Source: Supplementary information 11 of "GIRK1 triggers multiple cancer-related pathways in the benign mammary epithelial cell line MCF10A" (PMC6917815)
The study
The authors stably overexpress GIRK1 in benign MCF10A and malignant MCF7 cells and compare them with wild-type and eGFP-only control lines, including in motility, adhesion and wound-closure tests.

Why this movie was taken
It is a representative scratch-wound recording. File order suggests MCF7 overexpressing GIRK1, but the file has no descriptive caption or label, so line and genotype are unsure; it could be another MCF7 or MCF10A line. Cells grown to 90% confluence were scratched with a pipette tip (gap roughly 1 mm), rinsed and imaged in fresh medium. Single panel, grey transmitted-light image. The yellow (cell sheets), red (objects in the gap) and green (small patches in the sheets) appear to be overlays from image analysis with an ImageJ macro, not fluorescence; the paper does not explain the colours. MCF7 lines were imaged every 30 min for 36 h, MCF10A lines every 20 min for 24 h. No clock or scale bar; some video frames are repeats.

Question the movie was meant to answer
How do the sheet edges and the gap change over time after the scratch?

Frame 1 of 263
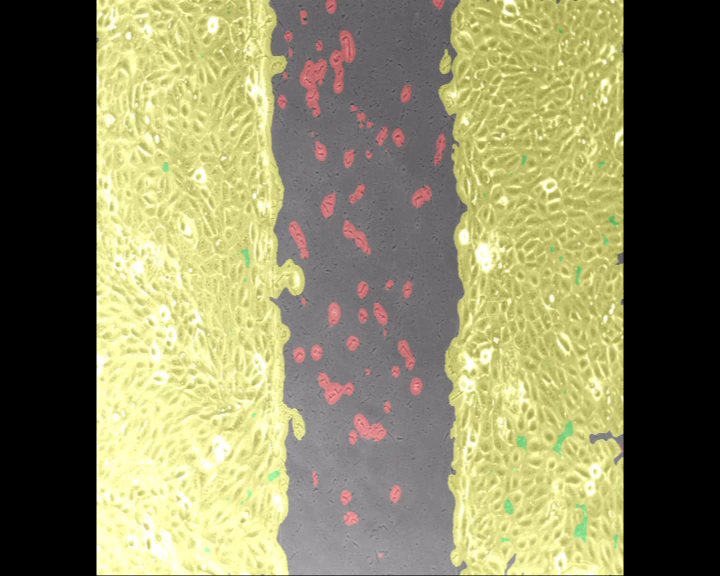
Two sheets of human mammary epithelial cells face each other across a strip that a pipette tip has just cleared. In such sheets, cadherin junctions couple each cell to its neighbours, and integrins anchor it to the substrate. Scraping removes neighbours and so gives the margin cells a free edge. In other epithelia, those cells respond within minutes to hours by extending Rac- and Arp2/3-driven lamellipodia and pulling followers along through their junctions, while proliferation adds cells over longer periods. The assay asks how fast this coordinated advance closes the gap, and in this study whether GIRK1 alters it; the line and genotype here are uncertain.

The sheets are still in an early wound state. Behind both margins the cells are closely packed and polygonal, with only small openings between them, so the monolayers are nearly confluent. The margins run almost straight and parallel, with a bright, compressed rim that is thickest on the left, probably cells folded or damaged by the tip. No broad lamellipodia are evident yet. The separately outlined objects in the gap enclose thin dark streaks rather than recognisable spread cells, so most are probably scrape residue. Most small projections from the left-hand margin enclose the same kind of streak, so they are probably residue joined to the outline rather than cells reaching out; one may hold a loose, rounded cell. Scattered bright, rounded cells in the sheets may be dividing, dying or loosely attached.

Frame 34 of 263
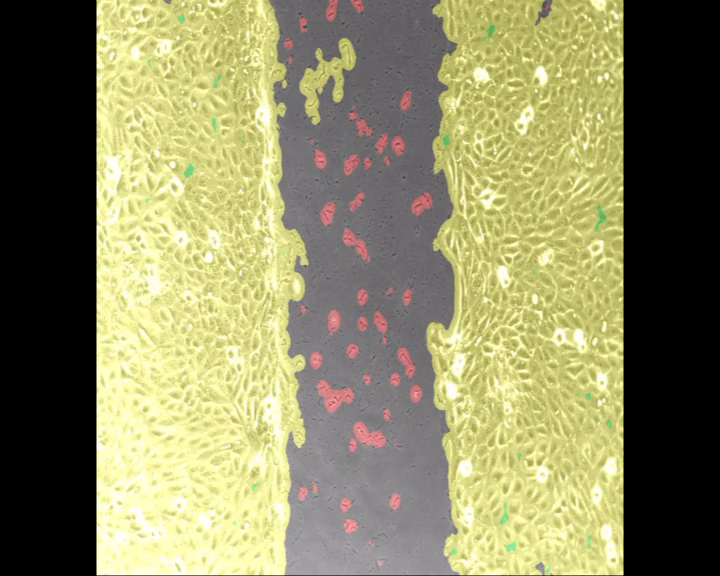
The sheets are moving from a passive cut edge to an uneven, collective advance, so far mainly on one side, and have covered about an eighth of the gap. The right-hand margin was nearly straight; it now carries several blunt lobes pushing into the gap. Between two lobes, the edge stays near its starting position as a smooth concave arc lined by thin cells stretched along it. This is the pattern expected when a few margin cells gain traction and pull neighbours through their junctions. In other epithelia, concave edges tend to assemble a contractile actomyosin cable while convex edges crawl (PMC12527913); such a cable could tension this arc, but nothing here reports actin or tension.

The left-hand margin keeps its thick rim and advances less. Some of its apparent gain comes from the outline absorbing adjacent streaks, and the branched cluster near the top was merely reclassified. The streaks stay fixed relative to each other, so they are more likely scratches or residue than crawling cells. Bright, rounded cells appear and vanish at different sites within both sheets, which fits ongoing division, though the cause is not resolved.

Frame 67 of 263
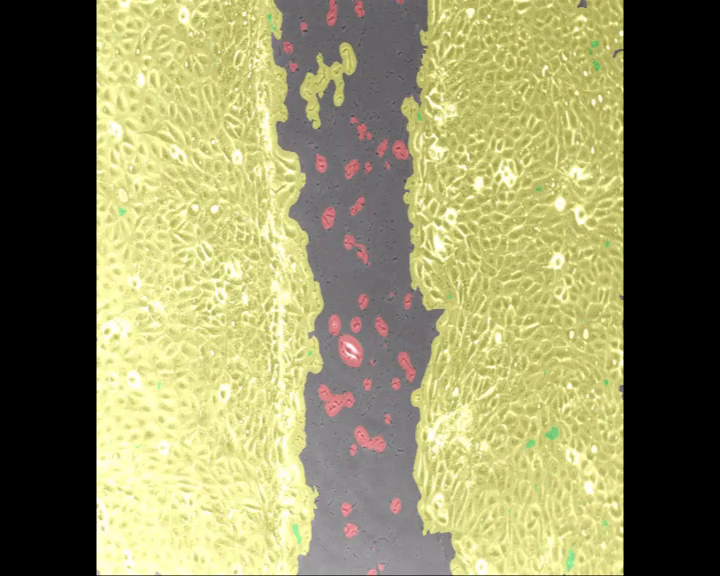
Both sheets now advance, and the gap narrows unevenly: by roughly a third mid-wound but much less at the ends. The left-hand cells have spread beyond the bright rim, which stays near its old position and so probably marks the original cut. The right-hand margin moves as broad blocks of connected cells, leaving a step near the bottom. Its former arc has become a sharp notch whose base has barely advanced while the flanks moved on. A contracting cable would be expected to pull the arc's base forward, so traction by the flanking cells explains this better, though tension cannot be excluded.

One margin cell probably broke its junctions at the right-hand lobe: a free, bright-edged cell appears beside it and ends about two-thirds of the way across the gap, spreading into a long spindle before becoming compact again. It passes the stationary streaks, so the outlined objects include at least one live, migrating cell. Cells behind both margins remain packed, and in the lower right-hand sheet they are becoming smaller and more crowded rather than stretched out, so movement, and perhaps division, must be supplying cells to the advance.

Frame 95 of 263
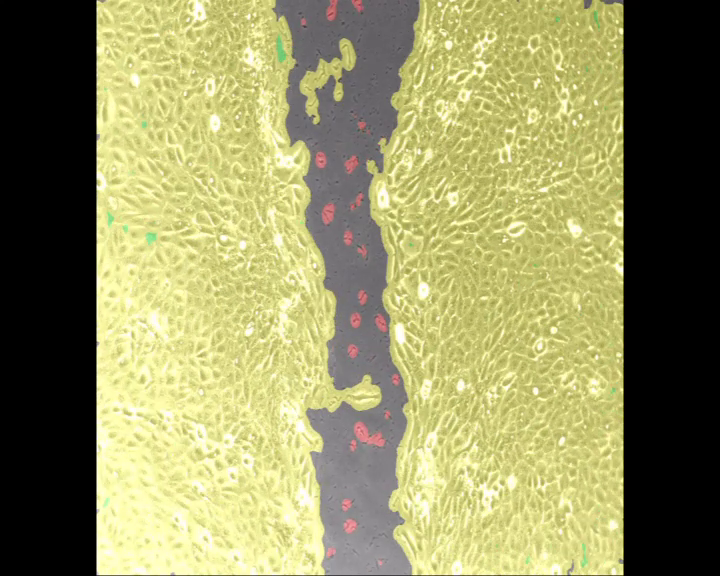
The right-hand sheet now leads closure, and its edge is straightening as lagging cells catch up with their neighbours. Its deep notch fills and its lower step disappears, while the middle of the gap shrinks by roughly a third to a half; the top closes least. The former flanks probably stretched or guided the laggards through shared junctions, though a transient supracellular actomyosin cable cannot be excluded without labelling. Many cells along both margins lie parallel to the edge, so advance does not depend on obvious pointed leaders. Cells behind remain continuous, consistent with followers moving and spreading as space opens.

The free cell elongates, rounds up, then respreads and moves back toward the right-hand sheet. Rounding could be attempted mitosis or temporary loss of adhesion; no clear pair of daughters is resolved. Its apparent tether to the left-hand sheet is at least partly the outline merging with old streaks, so it has not demonstrably rejoined. The left-hand bright rim breaks into patches, suggesting that damaged or piled-up cells are being dispersed or lost.

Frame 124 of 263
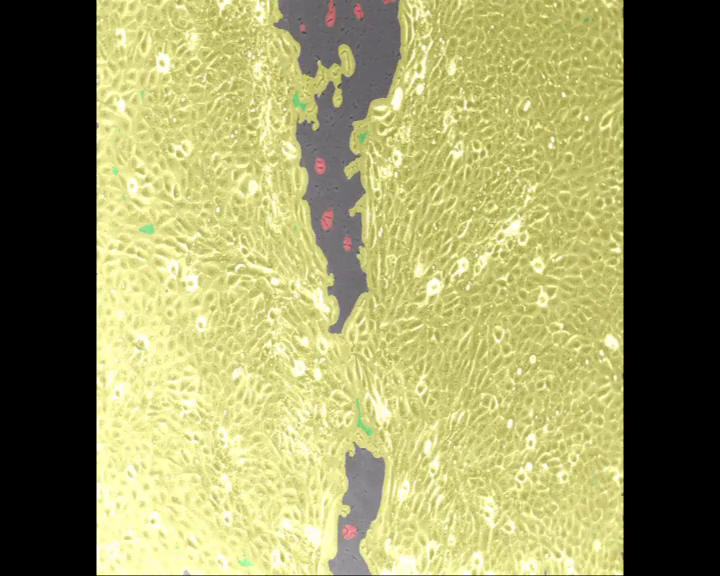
The two sheets have met, so closure shifts from crossing open substrate to joining opposing edges. The right-hand sheet supplies most of the advance: a blunt bulge below mid-wound reaches the left-hand sheet, then the contact lengthens, splitting the gap in two. The first narrow bridge passes over an old residue streak, so the outlines may join slightly before the cells do; one or two images later, cells clearly face each other across the join. Behind the bulge, elongated cells fan toward the meeting point, consistent with followers moving or being drawn into it. In other epithelia, such contact suppresses protrusions and builds cadherin junctions; here junctions are unlabelled, so firm adhesion is presumed. The lower end of the join is also overstated by absorbed residue, and a small unfilled opening remains inside.

The free cell separates from its apparent tether while the streaks stay behind, confirming it had not rejoined there. It becomes compact, moves along the gap toward its wider end by more than its own length per image, and then touches the right-hand margin just above the future bridge. By the next image it has flattened into that edge, so it most likely rejoined the sheet it came from. The top remains widest, with its left-hand edge advancing little; several new right-hand spikes there are absorbed streaks, not protrusions.

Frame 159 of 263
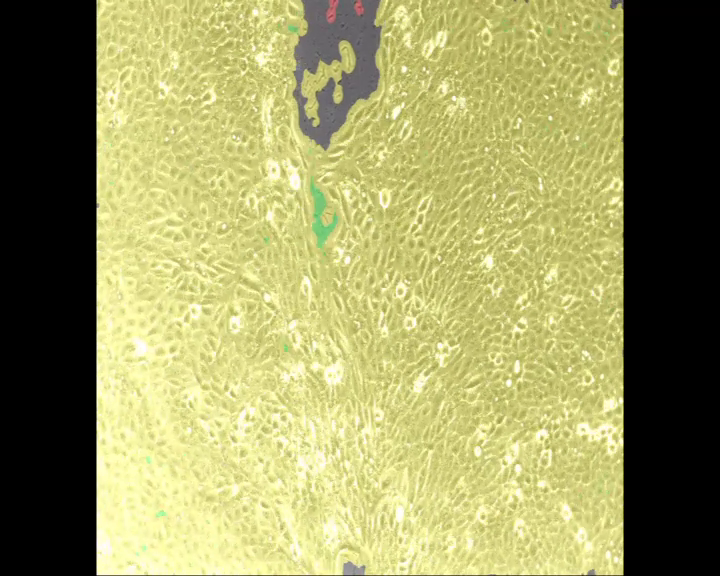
The sheets now close the wound mainly by zippering: new contacts form beside the existing join, so it lengthens in both directions. Below it, a second bridge pinches off a small pocket, apparently through merged residue at first and then probably by cells. The pocket narrows from side to side and fills, and the lower gap shrinks to a small remnant at the edge of the field. Above the join, the right-hand sheet still does most of the crossing. Its blunt lobe reaches the left-hand margin and traps a pocket of bare substrate, which then shrinks as bordering cells move in. A narrow channel briefly shows again before the pocket is cut off for good. The gap's abrupt drop at that moment is partly the analysis recounting this pocket as a hole inside the sheet.

Near the acute corners, cells need cross only a short distance, and traction by joined neighbours probably draws them in; purse-string tension around the pocket is possible but unlabelled. Along the older join, cells lie lengthwise in a continuous, streaming band, which fits jammed or sheared sheets rather than overlap. Residue streaks stay fixed until cells reach them, so they barely obstruct migration. The upper left-hand flank remains nearly stalled, its cells stretched along the edge.

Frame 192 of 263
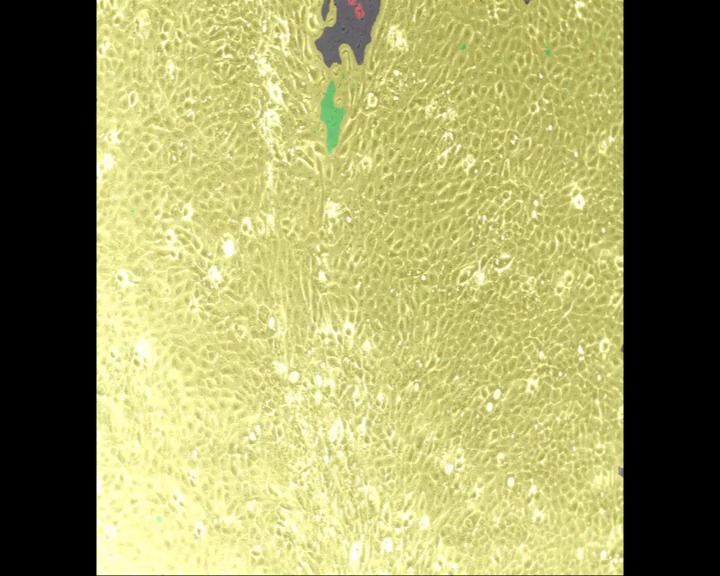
The last open substrate is now being covered mainly by the two flanks converging. The apex of the upper gap barely shifts while the sides draw in, so upward zippering has largely stalled. The upper left-hand flank, nearly stalled before, now contributes: its cells elongate toward the gap and reach the old streaks. Part of that gain is the outline absorbing residue, with bare patches left behind it. The same residue helps cut the lower gap off as a "hole", so this pocket need not be fully enclosed by cells.

The earlier pocket shrinks, pauses while becoming rounder, then closes quickly. Cells crawling in from its rim, perhaps with actomyosin contraction, could explain this. The bottom remnant also closes. Across much of the lower join, cells now look compact and polygonal, though elongated cells persist midway, suggesting the monolayer is gradually repacking. Junctions and division remain unresolved.

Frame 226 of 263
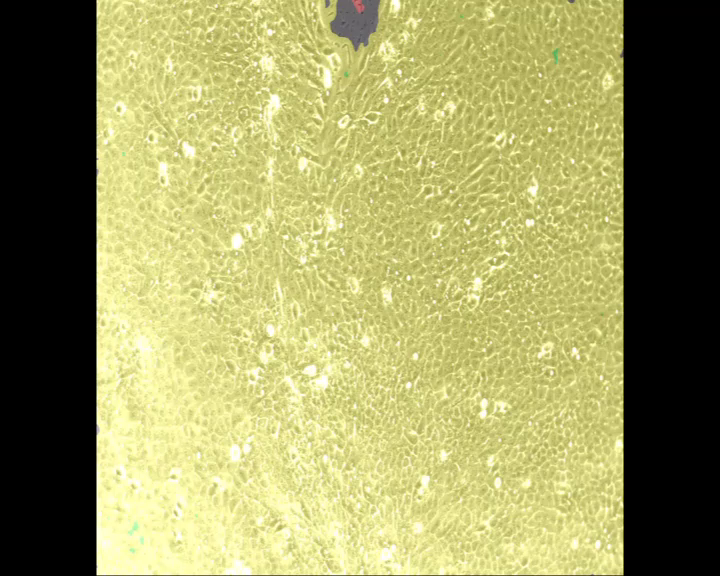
The system is finishing closure over the last bare patches while the joined epithelium repacks. The elongated pocket first narrows from side to side while keeping most of its length, then breaks into small openings and disappears. That sequence favours lateral crawling and spreading by the flanking cells over even purse-string contraction, though tension could still help. The lower opening briefly reappears before it is lost, and a smooth, cell-poor strip remains there. Cells have probably covered it with thin lamellae, but a little bare substrate may have gone undetected.

The open gap above shrinks slowly. Its left-hand margin now advances more than the right, and its apex draws back modestly, so some zippering continues. Cells on both sides slant toward the seam, consistent with continued inward traction. Midway down the older join, the long streaming cells have largely given way to shorter, polygonal ones. This supports gradual relaxation through shape change and neighbour exchange, with division possibly contributing.

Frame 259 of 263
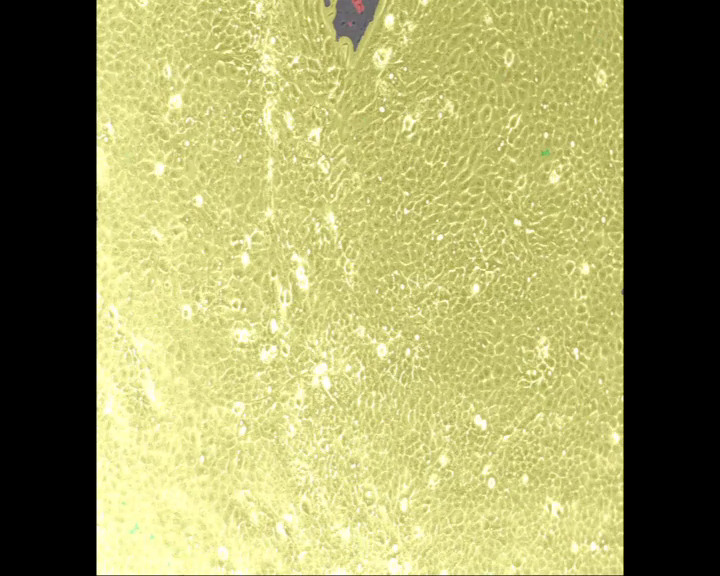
The last open wedge is barely closing, and only near its tip. The lower right-hand margin slants further across the bare substrate and tapers the gap to a point, while higher up both margins stay almost where they were, so the open area shrinks by only about a fifth. Measured against the fixed residue, the apex gains just a few pixels, less than a cell length, and what looks like slipping back and forth is mostly the whole field shifting. Without junction or actin markers, traction by the flanking cells remains the simplest explanation for the remaining advance.

Just below the apex, the smooth band of stretched cells shortens and gives way to more polygonal outlines, consistent with falling tension and neighbour exchange. In the right-hand sheet, several nearby cells round up at almost the same time. At least two look two-lobed at the same site in the next image, and all have flattened out of sight one image later. Rounding that lasts only one or two imaging intervals is what mitosis would produce, so these are plausible divisions, though no daughters are tracked. Division could therefore add cells and ease packing late on. Part of the left-hand bright rim persists as a scar.

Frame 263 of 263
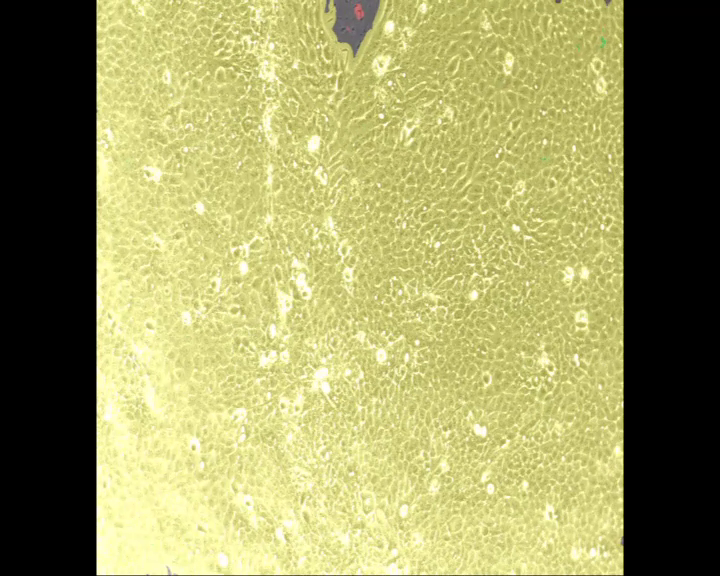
The epithelium ends the movie almost fully resealed, with one small wedge of substrate still open; closure makes no measurable progress in this last short interval. The wedge's apex sits slightly lower, but the scar, the residue and rounded cells in both sheets shift by about the same amount, so this is field drift rather than retraction.

Cells just below the apex still slant toward the seam, so traction probably persists there, while older parts of the join remain polygonal and continuous. Individual cells change faster than the margin: beside the seam an irregular bright cell becomes compact and round, while one in the left-hand sheet loses its compact shape and looks more spread. A two-lobed bright cell appears in the right-hand sheet. These fit mitotic rounding, respreading and division, but detachment or death cannot be excluded. With line and genotype uncertain, this recording alone cannot show a GIRK1 effect.

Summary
Mammary epithelial cells resealed a scratch by moving as connected sheets: margin cells gained free space, probably pulled on the substrate, and followers kept the cover continuous. At frame 1 the margins were nearly straight. By frame 34 the right-hand margin had pushed out lobes, and by frame 67 both sheets were advancing, past a bright scar that still marks the left-hand cut at the end. The sheets met below mid-wound between about frames 113 and 120. By frame 159 contact had lengthened along the seam, leaving a trapped pocket and an upper gap. The pocket closed by frame 192. Converging flanks then narrowed the upper gap, slowing almost to a halt, while stretched cells along the older join gave way to compact, polygonal ones (frames 192 to 263). A small wedge stayed open. The spacing of distinct images fits either whole recording played evenly, so contact fell at about 10 to 11 h (MCF10A schedule, 24 h) or 15 to 16.5 h (MCF7 schedule, 36 h). Junctions, actin and division were unlabelled.

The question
The movie answers clearly how the edges and gap change, but only partly how fast, because it has no clock or scale bar. The edges go from straight to lobed, then meet (frames 1, 34, 67, 120). The outlined gap loses about 12% of its area by frame 34, a third by 67, half by about 88 (roughly 8 or 12 h), nearly 80% by 124, over 90% by 159 and about 98% by the end. It closes mid-wound first and at the top last. In frame 159 a wedge and a trapped pocket remain above the seam, with a remnant at the bottom. At the top, the gap has lost over half its starting width by frame 159 and roughly 70% by frame 263, so closure is incomplete. Some apparent edge gains are outlines absorbing residue, so these figures slightly overstate closure. Supplementary movie 13 shows the same recording, so file order is weak evidence of identity. Supplementary movie 12, a different unlabelled wound of equal video length, still has about 18% of its gap open at the end. One recording of uncertain line and genotype cannot reveal a GIRK1 effect.

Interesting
The sheets swap leadership. The right-hand side supplies most early advance, but at the top its margin nearly stalls after frame 159 while the left-hand one catches up. The damaged left-hand rim may have delayed its cells. I am confident of the asymmetry, not its cause. Compare scratches with barrier-removal wounds, using traction force microscopy.

Cells in the lower right-hand sheet become smaller and more tightly packed, by roughly half again as many per area between frames 1 and 263, although the sheets now cover more ground. Much of this rise comes before the sheets meet, so closure there is not simply thinning. Several cells round up, look two-lobed and flatten around frames 249 to 256, which fits division, but cells may also enter from outside the field. Confidence is moderate, because counts of unlabelled cells depend on the detection settings. Count labelled nuclei, and block division with mitomycin C.

A single cell left the right-hand margin around frame 45, crossed about two-thirds of the open substrate, rounded, respread, turned back and then moved along the gap. By frames 106 to 109 it had most likely flattened back into the right-hand margin, just above the future bridge. It may show reversible loss of junctions or a division attempt. The movement is clear; the rejoining is probable, as it rests on following one cell between images. Track it with labelled E-cadherin and histone.

